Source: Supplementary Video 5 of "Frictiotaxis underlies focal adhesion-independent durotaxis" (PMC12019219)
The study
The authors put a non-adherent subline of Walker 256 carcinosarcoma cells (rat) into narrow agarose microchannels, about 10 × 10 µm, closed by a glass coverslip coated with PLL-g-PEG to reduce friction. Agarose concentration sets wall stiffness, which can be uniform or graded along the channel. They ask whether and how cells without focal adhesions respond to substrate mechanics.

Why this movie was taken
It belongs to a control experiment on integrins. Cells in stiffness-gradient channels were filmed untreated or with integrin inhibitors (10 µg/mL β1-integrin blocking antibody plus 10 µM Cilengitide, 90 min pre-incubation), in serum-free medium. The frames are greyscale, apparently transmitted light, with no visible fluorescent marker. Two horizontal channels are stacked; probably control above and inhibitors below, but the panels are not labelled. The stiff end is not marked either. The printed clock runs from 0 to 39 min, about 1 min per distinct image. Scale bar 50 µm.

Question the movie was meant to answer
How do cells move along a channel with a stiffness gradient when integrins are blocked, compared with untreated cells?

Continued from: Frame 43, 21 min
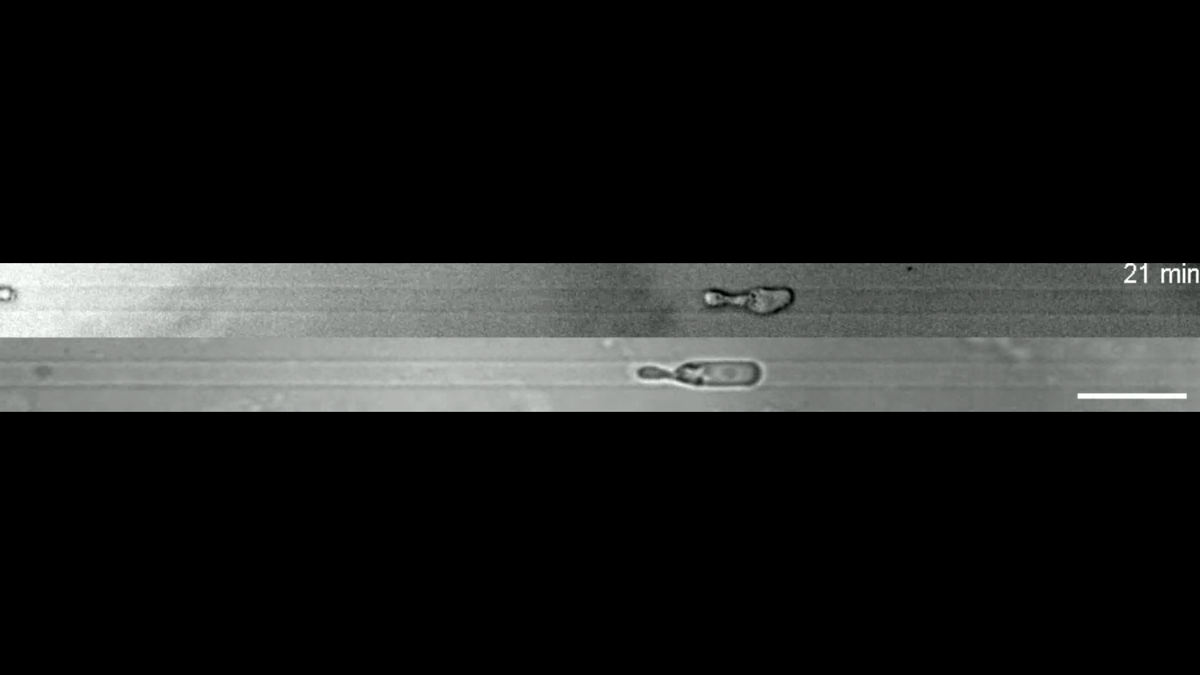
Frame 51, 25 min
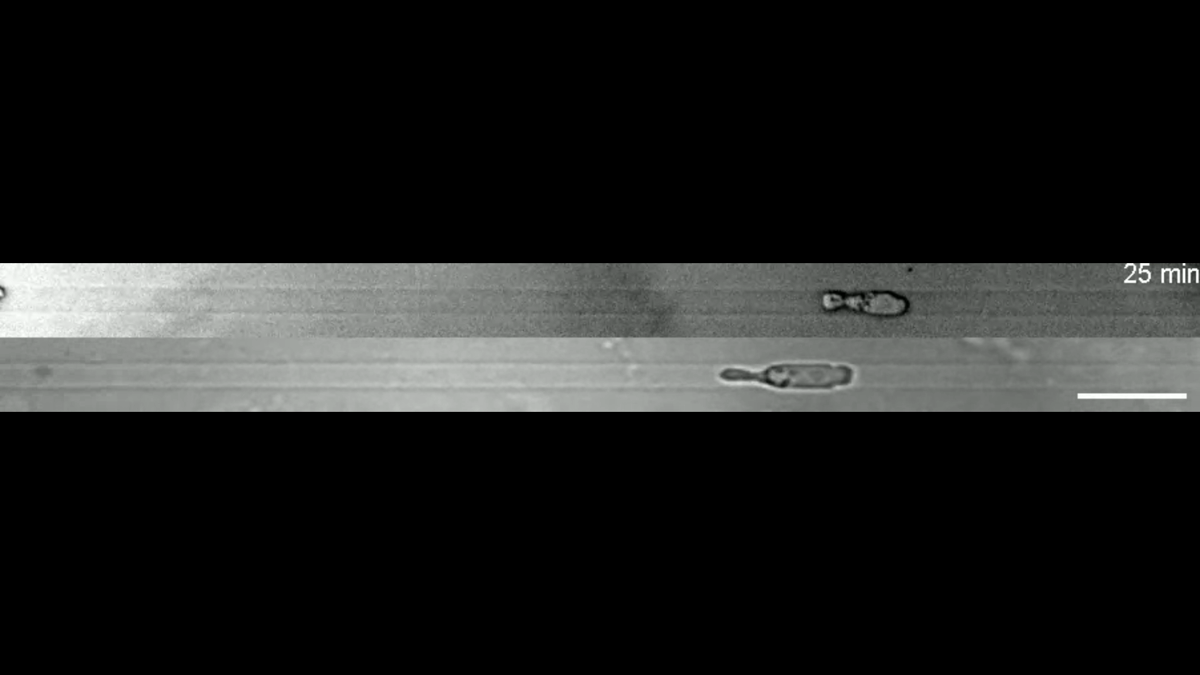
Both carcinoma cells keep migrating but slow down over the same minutes, as they also did, less strongly, around 17 min. The upper, presumably untreated cell's front drops from about 19 to 6 µm/min by 24 min, squaring into a blunt plug. Its rear keeps closing at about 12 µm/min, so the cell compresses from 42 to 36 µm before the front springs out at about 15 µm/min. This third stall with continued rear advance strengthens the idea that the rear stores pressure, probably through myosin contraction, until the front cortex yields.

The presumed inhibitor-treated cell decelerates smoothly at both ends, from about 14 to 8 µm/min, and stretches slightly to 61 µm. A round inner body about 5–6 µm across, probably a nucleolus or part of the nucleus, stays at a nearly fixed distance behind the front, so the body still travels as a unit with weaker thrust. A shared slowdown could reflect changing wall stiffness or chance; minute-to-minute speeds of the two cells are otherwise only weakly related, which favours chance, and the unmarked gradient leaves this open.

The second cell's edge withdraws further, so its earlier advance was transient protrusion.

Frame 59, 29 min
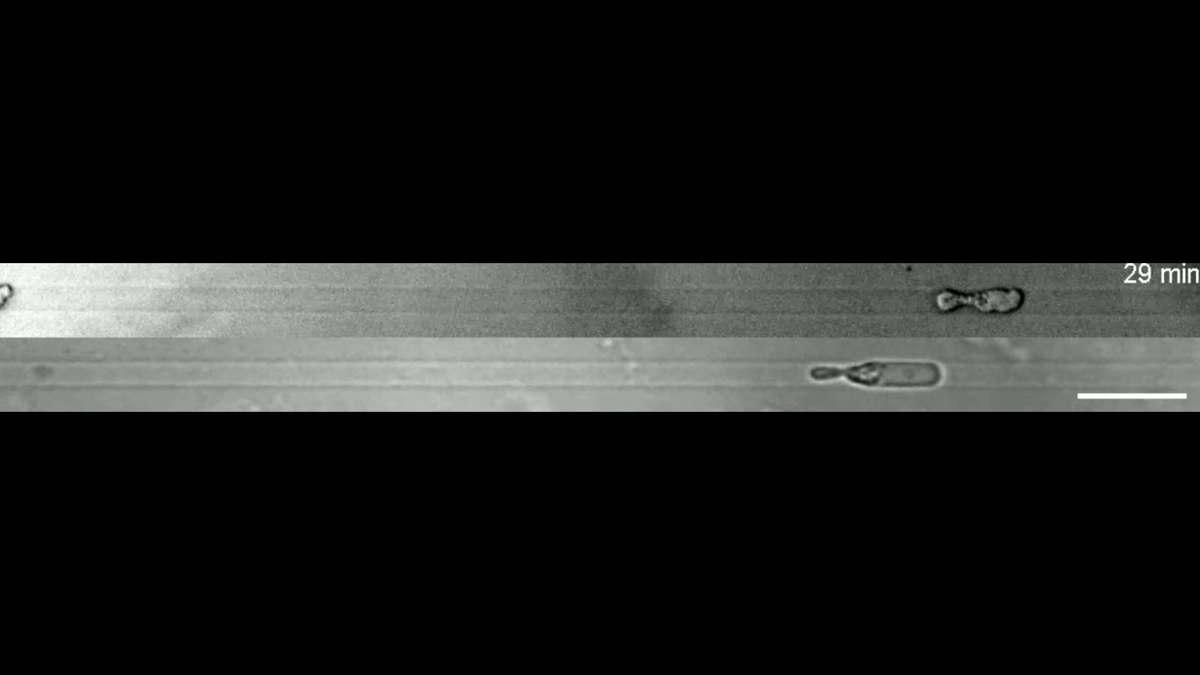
Both carcinoma cells keep migrating, but only the upper, presumably untreated cell returns to its earlier speed. It covers about 53 µm in 4 min, against 41 µm for the presumed inhibitor-treated cell, which stays near 10 µm/min apart from a one-minute forward jump of its front at 27 min. The shared slowdown therefore does not resolve in step, which makes a common cause less likely.

The upper cell slows from about 17 to 8 µm/min by 28 min as its front turns blunt and lobed, then regains 15. This time the rear slows equally and length stays near 40 µm. Unlike the 24-min stall, this dip shows no compression that would suggest pressure building behind a blocked front. Thrust probably fell along the whole cell, through weaker contractile flow or less wall friction.

In the lower cell, a squared front sprouts a corner bud along one wall at 27 min, briefly lengthening the cell from about 59 to 64 µm, and is smooth again a minute later. The rear and the round inner body advance at a steadier 9–12 µm/min, so bleb-like front expansion probably rides on continuous body drive.

The second cell re-extends only a few micrometres.

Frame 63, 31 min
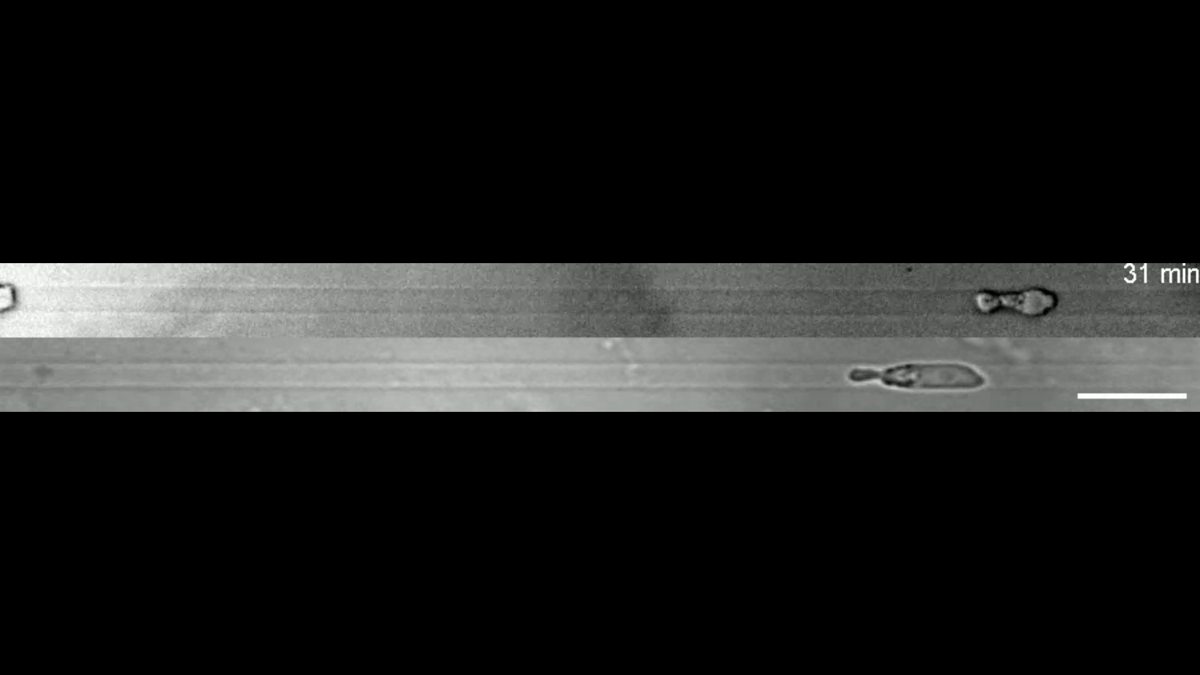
Both carcinoma cells keep migrating, but the presumed inhibitor-treated cell now regains the lead: its front covers about 20 µm in 2 min, against 15–16 µm for the upper, presumably untreated cell. This renewed exchange weakens the case, raised at 21 min, for a consistent inhibitor effect.

The upper cell's front slows to about 6 µm/min as it slants into a point along one wall, then makes a small central nose and recovers to about 9–10 µm/min. Its rear knob advances steadily at about 9 µm/min, shortening the cell from 40 to about 38 µm. The long neck shrinks to a tight waist beside the knob as the clear front swells. This resembles a milder 24-min stall, with probable myosin contraction squeezing cytoplasm into a front that yields locally.

The lower cell's notched, square front tapers as it advances about 10 µm/min; the rear and round inner body lag only slightly, stretching it by 1–2 µm.

The second cell's edge squares off against the walls with almost no advance.

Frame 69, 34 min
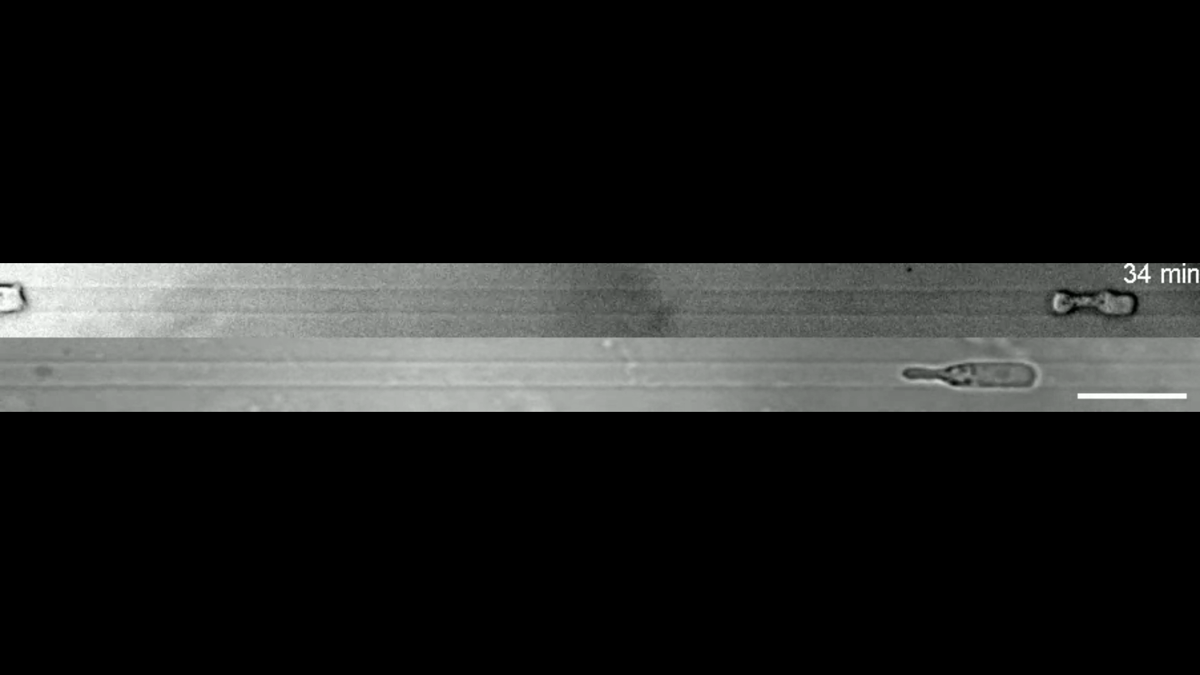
Both carcinoma cells keep migrating, and the lead switches back: the upper, presumably untreated cell's front covers about 37 µm in 3 min, against 24 µm for the presumed inhibitor-treated cell.

In the upper cell, the central nose is absorbed into one elongated front that advances about 14 µm/min, then squares off and slows to about 10. The rear knob holds about 12 µm/min throughout, so the cell stretches from about 37 to 41 µm before shortening to 39. The neck lengthens again, suggesting that cytoplasm packed forward during the stall has been spent on extension. Steady rear motion under a fluctuating front again favours continuous, probably myosin-driven, propulsion.

The lower cell's front surges from about 7 to 12 µm/min as it becomes lobed, then drops to about 5 as it rounds into a smooth plug. Its rear also falls from about 10 to 5 µm/min and length stays near 62 µm, so whole-cell thrust probably weakened rather than the tail sticking.

The second cell's edge creeps forward about 4 µm, too little to establish migration.

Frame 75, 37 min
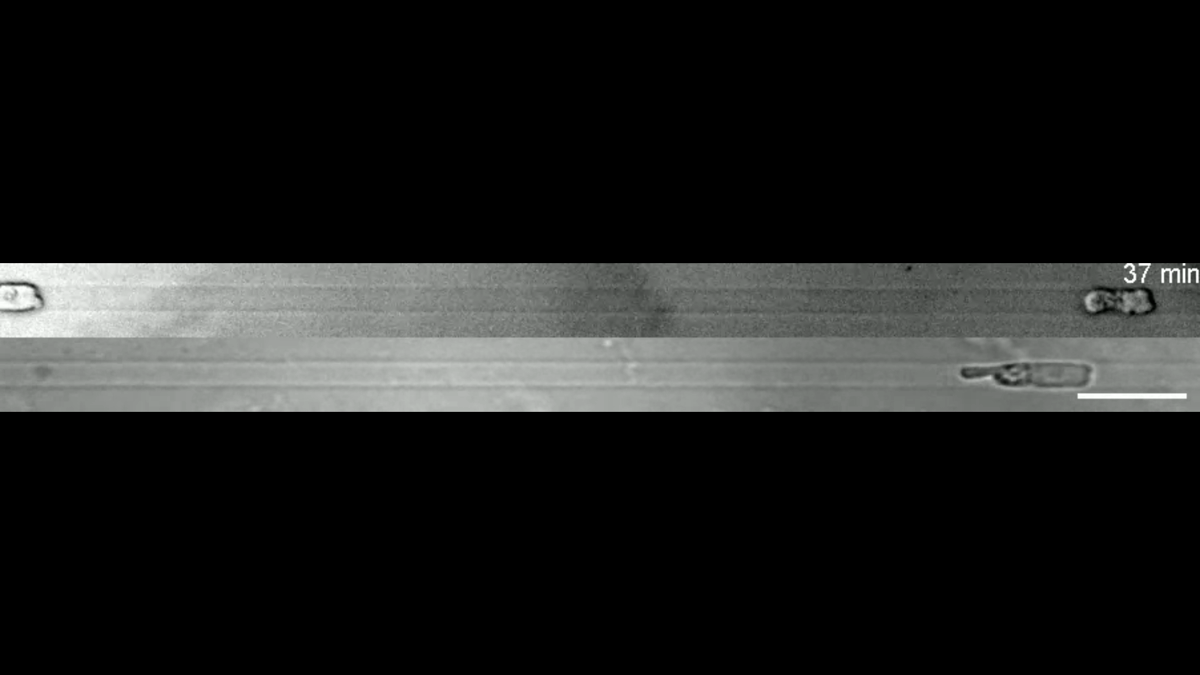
The upper, presumably untreated carcinoma cell enters its deepest slowdown, while the presumed inhibitor-treated cell recovers and takes the lead: fronts cover about 8 versus 26 µm in 3 min. The upper cell's front slows from 4 to 2 µm/min, rounding up and then breaking into lobes. Its rear first outruns the front, compressing the cell from 39 to 33 µm, but also falls from about 7 to 3 µm/min. The neck shortens and thickens, so cytoplasm is probably backing up there rather than feeding the front. Weak forward expansion, reduced cortical drive or a local change in the channel could explain this.

The lower cell sprouts a corner bud at 35 min, which merges into a smooth front as the rear accelerates from 7 to 11 µm/min, again bleb-like expansion followed by contraction or recoil.

The second cell's edge advances about 7 µm and a round internal body follows, so its body is now probably moving forward too.

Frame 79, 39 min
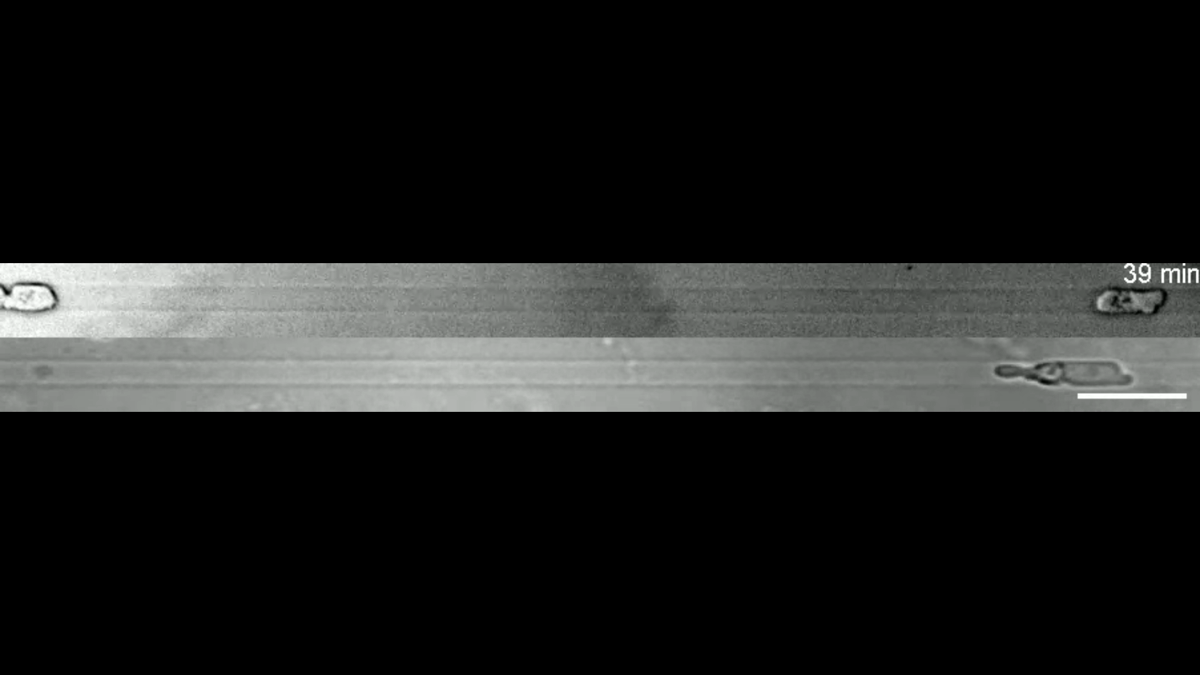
The presumed inhibitor-treated carcinoma cell accelerates while the upper, presumably untreated cell stays nearly stalled, still creeping at about 2–3 µm/min. In the upper cell, both ends now move at nearly the same slow pace, keeping length near 32 µm. Its neck fills out into a compact plug before the front tilts and notches at one wall, so weak thrust along the whole cell fits better than a blocked front still being compressed.

The lower cell's front speeds from about 5 to 14 µm/min as another bleb-like corner bud runs along one wall. Its rear also quickens, from about 6 to 10 µm/min, so protrusion and body drive rise together.

The second cell is now clearly migrating: its front and internal body advance about 6–8 µm, and a narrow waist emerges behind.

Both main cells travelled roughly 450–500 µm. If the panel assignment holds, β1/αv integrins are dispensable for sustained migration here, though the unmarked gradient leaves durotaxis untested by these frames alone.

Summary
These confined carcinoma cells probably move by contracting and driving their cortex rearward against the walls by friction, while the front expands and the rear retracts. Neither myosin nor cortical flow is visible here; in other movies from this study, labelled myosin concentrates at the rear of such cells, and a ROCK inhibitor stops both blebbing and migration. Both cells were polarised at 0 min, with a bulky front and a uropod-like rear knob behind a neck, and neither reversed in 39 min. The upper, presumably untreated cell travelled about 500 µm (13 µm/min) and the lower, presumably inhibited cell about 450 µm (11.5 µm/min).

The lead in speed changed several times. The upper cell averaged about 15 µm/min until 29 min, with brief dips such as that at 24 min, then about 11 until 34 min, then nearly stalled. The lower cell slowed gradually, from about 15 µm/min over the first 9 min to 9 over the last 10, with a brief late acceleration. Fronts repeatedly squared, lobed or budded while rears usually advanced more steadily. In the first 4 min the lower cell also pushed thin lobes beyond the channel lines, alternating sides. A second cell probed the upper channel from about 15 min and was clearly migrating by 39 min.

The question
The movie answers this partly. If the lower panel is the inhibitor condition, a cell with β1 and αv integrins blocked still polarises, keeps front and rear coupled and migrates persistently in the same direction as the untreated cell, at similar speed. The frames at 0, 9, 18, 29 and 39 min show this. Integrin engagement therefore appears unnecessary for sustained movement here.

Whether cells follow stiffness is not shown by the frames: the stiff end is unmarked, there is no uniform-stiffness channel, and both cells already faced the same way at 0 min. The authors' caption calls this durotaxis, which would put the stiff end ahead of the cells, but that rests on their wider data. With one fully tracked cell per condition, modest effects cannot be excluded, and the frames cannot confirm that the block was complete.

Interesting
1. The lower cell's average speed falls in each successive stretch (about 15, 13, 11 and 9 µm/min). Speed could depend on local stiffness or friction, or the drug or cell state could drift. Confidence is high in the decline, low in the cause. Test: track many cells in uniform, graded and reversed channels, with and without inhibitors.

2. The upper cell's neck fills in as it stalls after 34 min, while the lower cell keeps its neck and keeps moving. The neck may be a contractile ring whose loss removes thrust, slowing may simply let it relax, or the cell may be losing polarity: in another durotaxis movie from this study, a cell that lost its neck and stalled later reversed. Confidence is moderate in the association, low in causality. Test: keep filming after the stall, image myosin II and actin, and inhibit contraction locally.

3. Corner buds form along one wall and merge into the lower cell's front (most clearly at 27 and 35 min, with another at 39 min), suggesting blebs where cortex yields. Similar front buds on an actin-labelled cell in this study's untreated control look dimmer than the cell edge behind them and are absorbed within tens of seconds, which supports this. Confidence is moderate. Test: image membrane and cortex together at second-scale intervals in inhibited cells; a bleb should begin as membrane lacking actin.

